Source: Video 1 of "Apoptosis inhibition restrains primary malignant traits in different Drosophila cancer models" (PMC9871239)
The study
The authors use Drosophila larvae mutant for the polarity gene lgl, whose wing discs grow into tumours. At 6 days after egg laying (AEL), a brief heat shock induces GFP-marked clones, either neutral or overexpressing MYC. Some larvae are then fed the pan-caspase inhibitor Q-VD-OPh (500 µM in food), to test what apoptosis does in these tumours.

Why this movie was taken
To document the whole-animal condition of one l(2)gl4 mycOVER individual after inhibitor treatment, at 11 days AEL. Wild-type larval life lasts about 5 days AEL and that of lgl mutants about 10. The view is a single panel showing one whole animal in ordinary colour light on a dark background; no fluorescent marker is evident. There is no printed clock or scale bar, and the real frame interval is not given. The file has 1764 frames.

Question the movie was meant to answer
What is the external state of this treated animal at this age, and is any internal movement visible, and with what timing?

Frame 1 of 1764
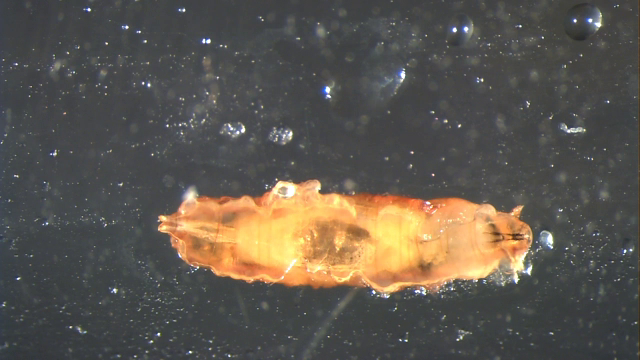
This is a whole Drosophila lgl mutant carrying MYC-overexpressing clones, fed a caspase inhibitor and filmed at 11 days AEL. Lgl normally maintains epithelial polarity and restrains growth. Without it, the imaginal discs, larval pouches that should form adult structures, become tumours. In other work, lgl mutants have an extended larval life and die around the prepupal stage (PMC2679652). Dying cells can also signal to their neighbours, so blocking caspases tests whether apoptosis helps or restrains these tumours. The discs and clones cannot be seen here; only the animal's overall condition can.

The animal has made a puparium, though an imperfect one: its cuticle is amber, as when a puparium tans, and a pointed projection beside the head is probably an extruded anterior spiracle, part of the normal pupariation programme (PMC8184853). Yet the body stays long, about 3.4 times its greatest width, the head end with its black mouthparts is not drawn in, and the wall is wrinkled and translucent. Two pale tracheal trunks converge on the posterior spiracles. Opaque yellow tissue, probably mostly fat body, fills mid-body while both ends look clearer, suggesting the contents have withdrawn from the cuticle. The dark, speckled central area could be gut, a gas space or degenerating tissue. No adult eyes, legs or wings are evident. One still cannot show whether it is alive; heartbeat or gut or muscle contractions would.

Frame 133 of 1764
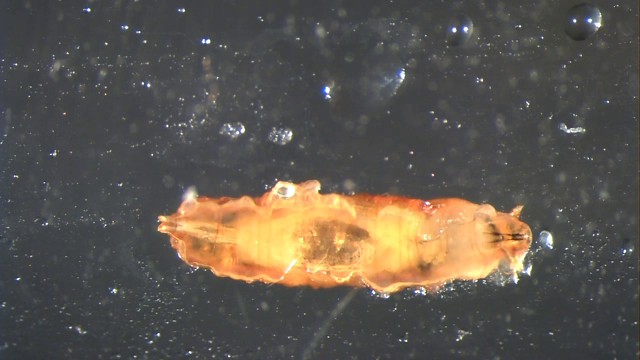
The animal is almost certainly alive, because something inside it beats, most likely the heart. Seven times in this interval the yellow clump at the posterior edge of the dark mid-body area, probably loose fat body, is thrown into a brief bright flash and falls back. The pulses come about every 18 file frames at first and stretch to about 24 by the last, near frame 127. A small spot at the anterior side of the dark area brightens with the clearest of them, and after several a patch near the middle shifts about 9 frames later.

An evenly spaced, local pulse fits the dorsal heart pushing haemolymph and the tissue suspended in it. Gut muscle remains possible, but would probably be less even, and settling would not repeat. The mobile clumps make a purely gas-filled space less likely. The mouthparts, tracheal trunks and wrinkled cuticle do not pulse. A slight jolt of the whole view, debris included, near the end of the interval comes too late to explain the earlier beats. Without the real frame interval the rate cannot be given per second. The tanning and body shape do not progress.

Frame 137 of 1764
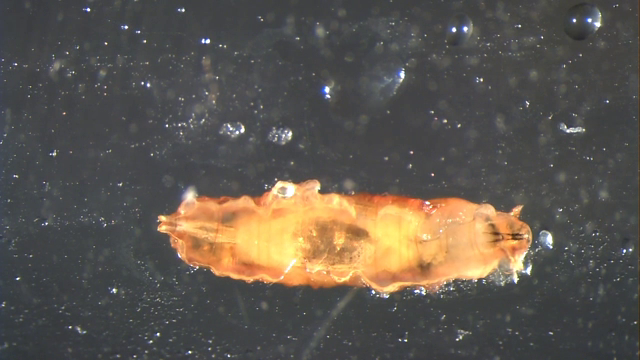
These few frames catch the second half of one beat. The yellow clump at the posterior edge of the dark mid-body area, which flashed near frame 127, has fallen back, and the patch near the middle now shifts in turn, about 9 file frames after the flash. The same order, posterior clump first and middle patch next, followed several of the earlier beats, so one pulse probably moves both.

The delay could be haemolymph pushed on through the dark area after the contraction, or the tissue springing back as the muscle relaxes; the moving wall itself cannot be seen, so these stay guesses. The whole view also jolts slightly here, debris included, which blurs fine detail and makes this a poor beat for judging shape. The order is trusted because it recurs when the view is steady. The mouthparts, tracheal trunks and cuticle move only with the view, so the animal itself makes no body movement.

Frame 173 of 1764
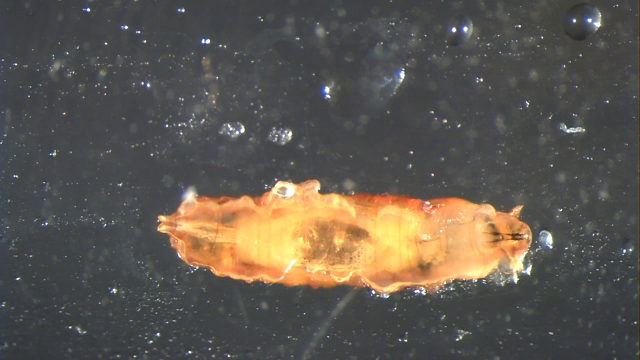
The pulse continues but has slowed: this interval holds one beat. The posterior clump of yellow tissue brightens again near frame 154–157, some 27–30 file frames after the previous flash, where beats first came every 18. The patch near the middle of the dark area follows at about 163, keeping the same delay. The visible push is also smaller than in the first beats.

A slowing, weakening pulse with its order preserved fits a heart whose pacemaker is firing less often better than scattered twitches of gut muscle. Part of the smaller push may be that the tissue itself lies differently, since the clump has become more broken up. In other larvae the heart slows or stops briefly under mechanical stress (PMC2932686), but one long interval cannot show why this one slowed. The mouthparts, tracheal trunks and wrinkled cuticle do not pulse, and tanning and body shape do not change.

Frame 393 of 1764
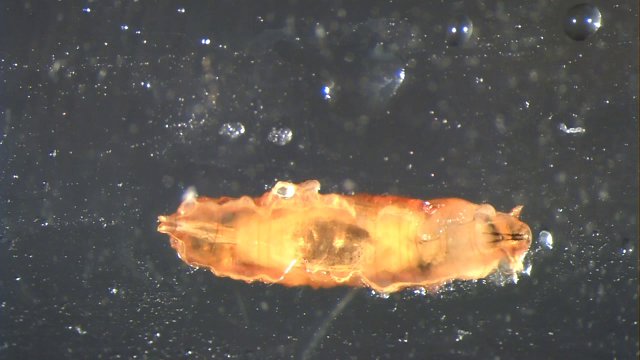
The animal's pulse recovers. About ten beats fall in this interval: the first are weak and uneven, with one gap of more than 30 file frames after frame 199, but from about frame 259 they return to every 18–21 frames, and from about 298 the posterior clump flashes strongly again. The middle patch follows many of them after the usual short delay.

A slower rearrangement lies on top of the beat. Between about frames 185 and 205 the yellow tissue near the middle of the dark area, probably loose fat body, gathers into a compact patch and stays there; later, around frames 300–355, the posterior clump fills out and then thins. Repeated pushes of haemolymph could shuffle loose tissue in this way, or a slow gut movement could reposition it.

The edge of the dark area, the mouthparts and the body wall do not pulse, and neither tanning nor body shape advances. The beat shows life, not progress through metamorphosis.

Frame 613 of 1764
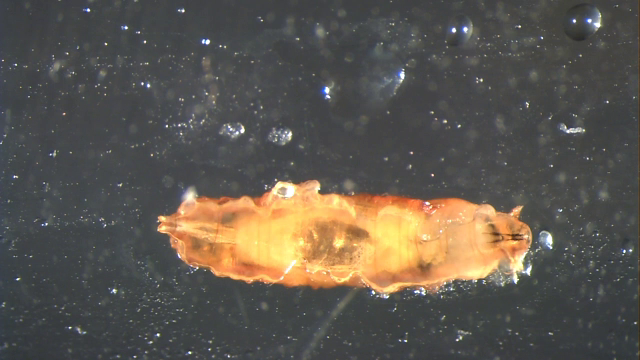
The heart, if that is the source, now beats steadily: about eleven beats come every 18–21 file frames. Each throws the posterior clump of yellow tissue into a brief flash, together with the small spot at the anterior side of the dark area. The middle patch shifts about 6–9 frames later, but at first only after every second beat; from about frame 553 it follows every one. The tissue returns to the same arrangement between beats, so there is no net change.

The skipped responses may mean that alternate beats push less strongly, or that the tissue has not recovered in time to move again.

The movement lies in the middle of the body. In larvae and early prepupae the broad heart chamber lies further back, between segments A5 and A8 (PMC4565115), and no pulse appears in the clear region there. A transparent heart could beat unseen and show itself only where its haemolymph stirs loose, reflective tissue. The mouthparts and body wall stay still.

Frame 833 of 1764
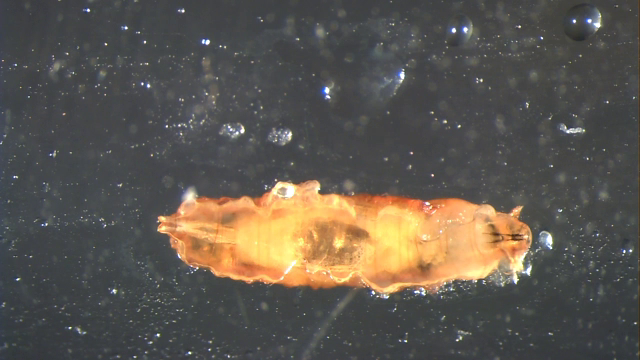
The animal's heartbeat slows and then stops. Seven more beats occur, near frames 619, 640, 658, 682, 709, 742 and 787, and from the fourth on the gaps lengthen steadily, to about 24, 27, 33 and 45 file frames. The last beats still move the posterior clump and, after their usual delay, the middle patch. By about frame 805 the yellow tissue has come to rest in its between-beats arrangement, and nothing inside the dark area moves for the remainder.

A smooth slowing into arrest looks like a pacemaker losing drive and is a stronger argument for the heart than any single beat. Two known situations resemble it: in partly dissected larvae the heart slows, pauses and then restarts by itself after osmotic stress (PMC2932686), and in normal early pupae it stops from time to time while its rate falls (PMC4565115). A dying heart could also look like this, and the stop alone cannot tell them apart. The mouthparts and wrinkled body wall remain still.

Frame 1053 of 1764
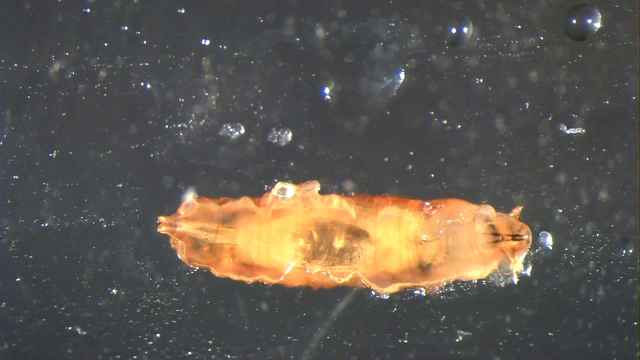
The heart is paused throughout this interval. The yellow clumps stay fixed in the arrangement they took between beats, for about 220 file frames in which the earlier rhythm would have given ten or more. This is a true stop, not a beat missed between views, since no pulse appears in consecutive images, although much smaller contractions could go unseen.

Rest in the between-beats arrangement fits a heart stopped relaxed rather than clenched, as larval hearts under stress stop in diastole (PMC2932686), but the wall itself is not visible. The pause also shows that the earlier movement was driven from inside the animal: with the drive gone, the loose tissue neither drifts nor settles.

The quiet by itself does not distinguish a resting heart from a dead animal. The mouthparts and body wall remain still, and there is no visible collapse or spreading darkening that would suggest decay.

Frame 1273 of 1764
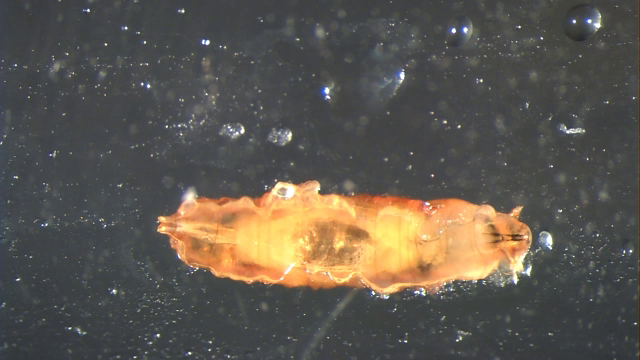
The heart starts again, which shows that the animal was alive through the pause. A faint pulse near frame 1060 ends a silence of about 270 file frames since the last beat; others follow near 1096, 1120 and 1141, each stronger and closer to the last. From about frame 1159 the beat is regular again at every 18 frames, as fast as at the start, and by about 1213 the posterior clump flashes as brightly as ever. The middle patch joins in from about 1168, after every second beat.

This mirrors the way the heart stopped: gaps lengthened into the pause and now shorten out of it. A pacemaker that falls silent and recovers explains both; settling cannot, and scattered gut contractions explain it poorly. In other larvae a heart stopped by pressure also restarts slowly before regaining its rate (PMC2932686).

The clear posterior region still shows no pulse, the mouthparts stay still, and outward form does not change.

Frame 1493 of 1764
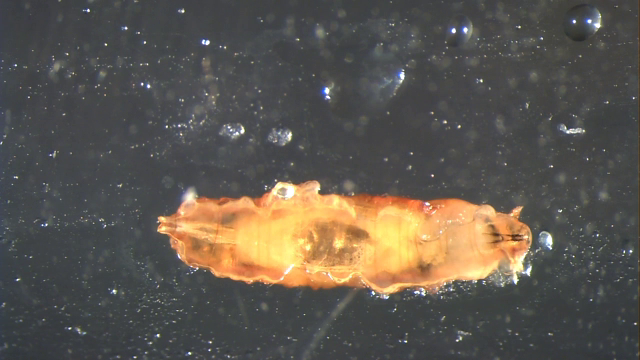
The resumed heartbeat holds. About ten beats come every 18–21 file frames, each flashing the posterior clump of yellow tissue, with weaker pushes near frames 1309 and 1330. Having restarted, the heart has regained a rhythm close to that before the pause, so the stop left no obvious lasting change in rate.

The loose tissue is also reshuffled more slowly. The compact patch near the middle of the dark area spreads out at about frame 1325 and gathers again at about 1400. The patch kept still while the heart was paused and moves about again now that it beats, so repeated pushes of haemolymph may be what shifts it; a slow gut movement is the alternative.

The mouthparts and wrinkled body wall do not pulse, the clear posterior region shows no beat, and the outward form does not advance.

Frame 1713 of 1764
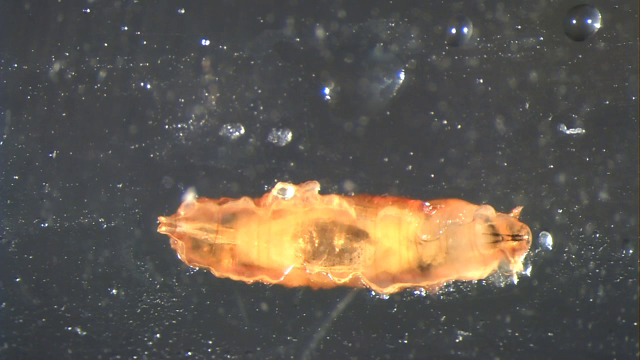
The heart goes on beating without a further pause: about eleven beats come every 18–24 file frames, from about 1495 to 1708. Their push on the posterior clump varies, with a particularly faint one near frame 1669, yet the timing hardly alters. Weak and strong flashes therefore reflect how firmly the tissue is moved or how it lies, rather than bouts of activity and rest.

From about frame 1550 the yellow tissue near the middle of the dark area, probably loose fat body, is spread into smaller flecks again and stays so. It is the second such spreading since the restart, and fits loose tissue that takes up either of two arrangements as haemolymph pushes it.

The animal is alive, but shows no feeding, crawling or progress in tanning. Its beating heart cannot by itself show whether caspase inhibition prolonged its survival or allowed its puparium formation.

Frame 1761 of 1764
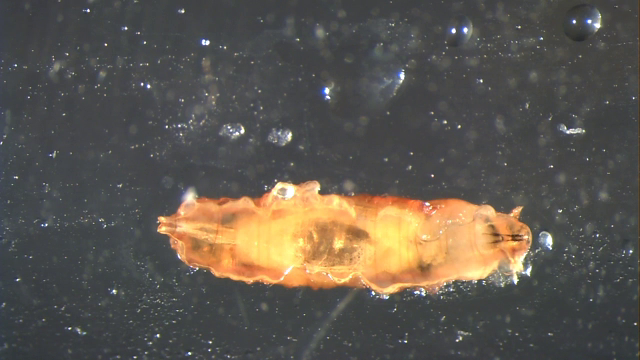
The heart is still beating as the movie nears its end. One more beat flashes the posterior clump near frame 1735, about 27 file frames after the previous one, and the middle patch follows about 9 frames later. Over the same stretch the spread flecks near the middle gather into a compact patch again. The last frames are still, but they are too few to tell a slightly late beat from the start of another pause.

Overall the animal is alive inside a motionless, tanned, elongated puparium, with no feeding or crawling and no visible adult structures. Its internal movement is best explained as a heartbeat that ran, slowed, stopped and started again. The heart wall itself was never seen, and without the frame interval neither the rate nor the length of the pause can be given in seconds.

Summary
Lgl normally keeps epithelia polarised and limits their growth. In its absence, imaginal discs become tumours, and in other work the larvae live long and die around the prepupal stage (PMC2679652). This treated animal, at 11 days AEL, has a tanned, amber puparium with a probable extruded anterior spiracle, but it is elongated, wrinkled and translucent, its head end is not drawn in and no adult structures are evident. Mouthparts and body wall stay still throughout, without feeding or crawling.

Inside, something beats, most likely the heart. Yellow clumps, probably loose fat body, are pushed within a dark mid-body area about 36 times up to frame 787, mostly every 18–21 file frames, with a slower spell around 127–259. The gaps then lengthen from about 24 to 45 frames, and the beat stops. Nothing moves for about 270 frames. Faint beats return from about frame 1060, strengthen and quicken, and from 1159 run every 18–24 frames almost to the end, about 33 in all after the pause. Tanning and shape do not advance, though the real duration is unknown. Discs, clones and caspase activity cannot be seen.

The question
The movie answers this largely. The external state is clear throughout, for example at frames 1, 833 and 1761: a motionless, tanned but misshapen puparium still showing larval mouthparts and tracheal trunks. Internal movement is visible, confined to the mid-body and rhythmic, with a pause between about frames 787 and 1060; the authors' caption likewise describes puparium completion with paused and resumed heart beats. The animal is alive. Timing is known only in file frames: about five distinct images per beat and a pause of roughly 13 beat lengths. The heart wall is not seen, and the frame interval is missing, so no rate can be given. One animal without an untreated control cannot show that the inhibitor prolonged life or allowed puparium formation.

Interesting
1. The heart slows into its pause and quickens out of it. Normal early pupae have such pauses while the heart slows (PMC4565115), and larval hearts pause under mechanical stress (PMC2932686), so this could be a sign of metamorphosis, of handling, or of illness. I am sure of the pattern and unsure of the cause. Timed recordings of treated, untreated and wild-type animals of matched stage, with a heart-muscle reporter, would separate them.

2. The patch near the middle of the dark area moves about 9 file frames after the posterior clump, often only after every second beat when beats are close together, and after every beat during the final slowing. Alternate beats may differ in strength, or the tissue may need time to recover. I am fairly sure of the skipping, unsure of the meaning. Imaging the heart wall and haemolymph flow together would test it.

3. The puparium is tanned but elongated, with the head end not drawn in. In other flies, loss of Dilp8–Lgr3 signalling gives thin, elongated puparia and can impair anterior retraction (PMC8184853); tumour-bearing or weak muscles might do the same. I am moderately sure of the shape, unsure of the cause. Filming pupariation and measuring ecdysone and Dilp8 would test it.

4. A small dark patch lies in the body behind the mouthparts and stays put. It could be melanised tissue, as haemocytes can produce around damaged or tumour tissue in other flies, or gut contents or dead tissue. My confidence is low. Dissection, haemocyte markers and prophenoloxidase mutants would test it, comparing treated and untreated siblings.

